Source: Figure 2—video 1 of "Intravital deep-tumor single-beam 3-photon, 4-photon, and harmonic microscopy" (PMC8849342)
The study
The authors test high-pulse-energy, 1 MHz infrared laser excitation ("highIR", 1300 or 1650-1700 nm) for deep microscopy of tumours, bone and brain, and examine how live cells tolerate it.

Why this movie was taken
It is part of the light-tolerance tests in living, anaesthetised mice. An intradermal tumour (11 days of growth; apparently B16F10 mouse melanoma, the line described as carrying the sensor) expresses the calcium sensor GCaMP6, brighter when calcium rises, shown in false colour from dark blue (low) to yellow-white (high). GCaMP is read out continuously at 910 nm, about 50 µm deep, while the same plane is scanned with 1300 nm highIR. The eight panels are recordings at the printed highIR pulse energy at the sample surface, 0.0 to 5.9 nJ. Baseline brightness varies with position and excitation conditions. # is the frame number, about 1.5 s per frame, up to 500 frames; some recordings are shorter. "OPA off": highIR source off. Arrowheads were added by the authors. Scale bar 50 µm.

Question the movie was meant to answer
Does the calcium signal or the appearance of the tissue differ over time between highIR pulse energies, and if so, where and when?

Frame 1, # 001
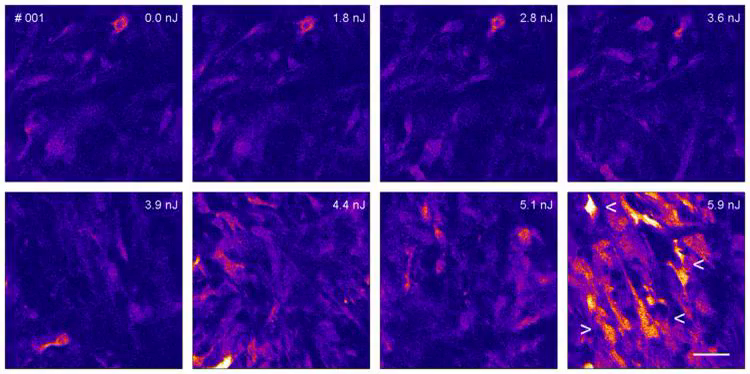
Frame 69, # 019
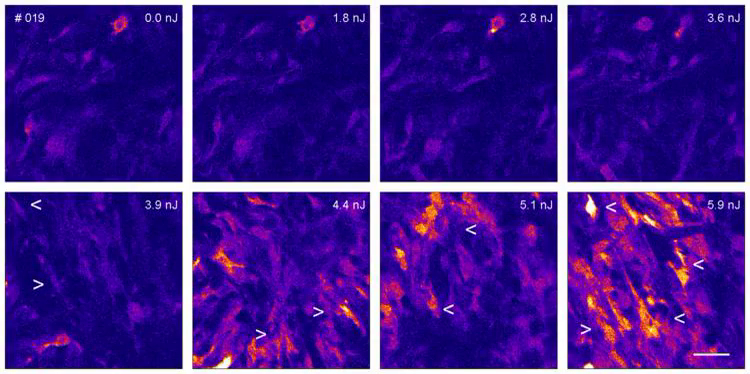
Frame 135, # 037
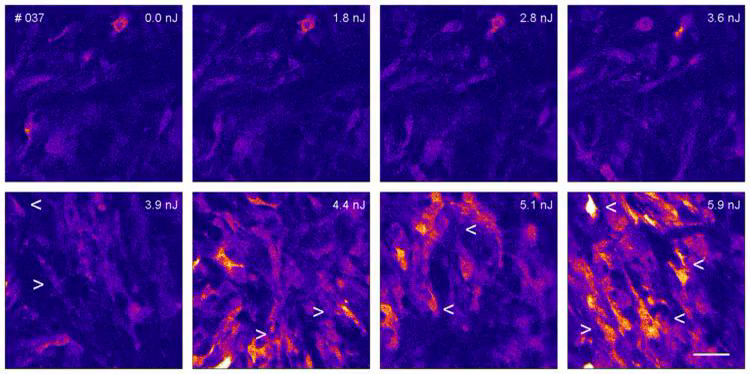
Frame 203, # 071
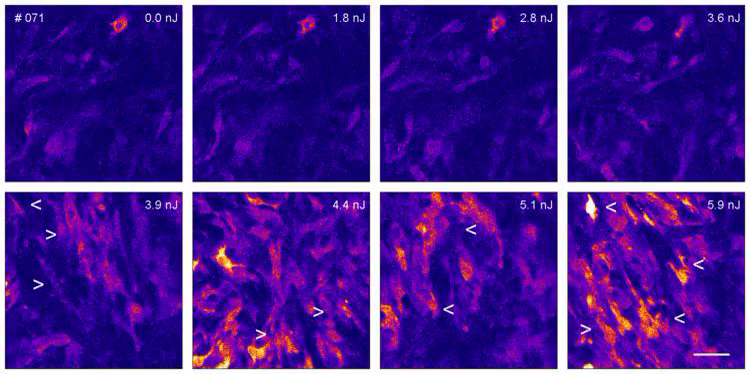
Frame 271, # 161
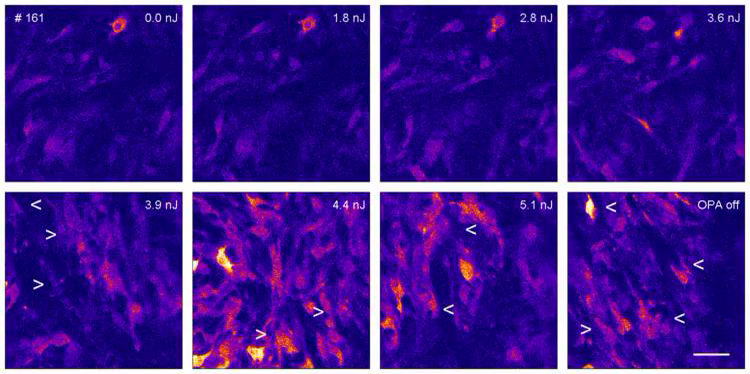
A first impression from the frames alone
One unexposed melanoma cell signals at one end, then at the other while the first end is still raised. Seen: without highIR, one end of the cell brightens from about # 027 and peaks near # 031 to # 033. The opposite end brightens from # 041 and peaks near # 043 to # 045. No front is visible along the shaft, and neighbours stay dim. Established: free calcium is strongly buffered, so local channel openings can create microdomains. Inference: the two ends may be separately excitable compartments (protrusion and rear, or two matrix contacts), or a slow messenger or ER signal may link them. A delay of roughly 15 s over a few tens of micrometres is slower than typical fast intracellular calcium waves. This is the cleanest physiological event in the movie because highIR was absent, although 910 nm readout light was present.

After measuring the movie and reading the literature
One tumour-cell strand flashes at two places
In a living mouse tumour, without the strong test laser, one strand that is probably a single stretched melanoma cell raised its calcium first around a swelling in its middle and then, about 20 seconds later, at its lower tip; this was seen once and did not recur in two later looks at the same strand.

What cannot be tested comes first. The movie has one plane, no membrane or nuclear channel, and compressed frames. It therefore cannot prove that the strand is one cell, that its two sites are independent, or what drives them. The claim rests on one event pair in one strand, in a field where the authors count 83 cells.

Seen: in the recording without highIR light, calcium signal rises around a swelling on a thin bent strand. It is absent at #25, strong at #27, peaks at #35 and is well down by #39. The lower tip, about 35-40 µm away, then lights up: quiet through #37, strong at #41, peak at #45, nearly gone by #51. The delay is about 21 s. The first reader's observation holds, with two corrections: the first site is a mid-strand swelling, not an end, and it peaks later than stated.

It is not noise or movement. The rises reach z = 26 and 14.5. The field moves by 0.1 px or less, lines beside the strand stay flat, and neighbours change by a few per cent. A blind search of the panel finds these two events and no others as large.

No front crosses the stretch between the sites. That stretch rises weakly in both events and is at baseline between them, but its middle responds only marginally. This weakens the case for a shared cytoplasm. Very sharp walls seen in a colour-based kymograph proved to be largely compression.

One cell with two local calcium rises is favoured (about 55%), because the outline is continuous in 3 of 3 recordings and the two rare events fall on one strand. Two cells end to end is a serious rival (about 30%): touching cells would look continuous at this resolution, and a small baseline dip lies near where the second event stops. A wave out of plane is less likely.

Against recurrence: the same strand shows no such sequence at 1.8 or 2.8 nJ (0 of 2). The isolated brightening at 1.8 nJ that I first took as a hint is within noise. Sampling after #051 could miss short events. 'Unexposed' means free of highIR only; the 910 nm readout ran throughout.

The paper mentions spontaneous fluctuations and plots a flat 0.0 nJ mean, but I found no subcellular site or sequence. The nearest opened work shows local-origin events in B16F10 cells at T-cell contacts. What remains new is the second site about 21 s later, n = 1. It is worth checking against raw data with the nuclear channel, and no more.

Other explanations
1. Two end-to-end or overlapping cells firing in turn, by coupling or chance: about 30%. For: marginal link response, small baseline dip at the boundary, different time courses. Against: continuous outline in 3 of 3 recordings. A nuclear channel (the line carries H2B-mCherry) would decide.
2. One cell with a wave out of plane or below detection: about 10%. For: single plane, compressed video. Against: the link is in plane and back at baseline at #37-39 before the tip fires.
3. An unlabelled immune or other cell touching two sites in turn: about 3%. T-cell contact gives local-origin events of about 30 s in B16F10/GCaMP6s; no immune label here.
4. Drift, focus or codec artefact: about 2%. Drift is 0.1 px or less and off-axis lines are flat; the codec sharpens edges but does not create the event.
The 910 nm readout runs throughout and cannot be excluded as a trigger under any reading.

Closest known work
Nearest opened: PMC8410835 (passages): B16F10/OVA with GCaMP6s, in vitro and in vivo; Ca2+ events start at the T-cell contact and last a median of 30 s, distinct from unspecific intracellular fluctuations. Same parent line and sensor, local origin. Left as new: a second site on the same strand about 21 s later, without an imposed T-cell contact (n = 1).
PMC8849342 (source, opened): reports spontaneous signals per cell, not where in the cell.
PMC8158756 (opened, passages): review of polarised front/rear Ca2+ and store-operated entry in migrating cells; its reference list names calcium flickers and TRPM7 sparks papers, which I did not open. Same principle; no two-site sequence in vivo in the passages read.
PMC12772526 (opened, passages): microglial process events in vivo mostly stay local and stop at branch points, some resuming. Different cell type.
PMC3931742 (abstract only): store-operated entry in melanoma migration.

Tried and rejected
- Sharp compartment walls: dropped; one edge lies on a 16-pixel codec block and luma edges are graded.
- Lower shaft firing alone at 1.8 nJ, #331: withdrawn. In luma it is z 3.7, no larger than chance excursions elsewhere, so it does not support independence.
- Shared cytoplasm from the link response: weakened; the middle of the link is marginal.
- Drift or axial shift: flat.
- Repeat at 1.8 and 2.8 nJ: none; the same procedure does detect the 0.0 nJ events.
- Video 2 event search: many 0 nJ clusters, with many starting together late in the record; not used.
- Ten literature searches: no report of this sequence found.

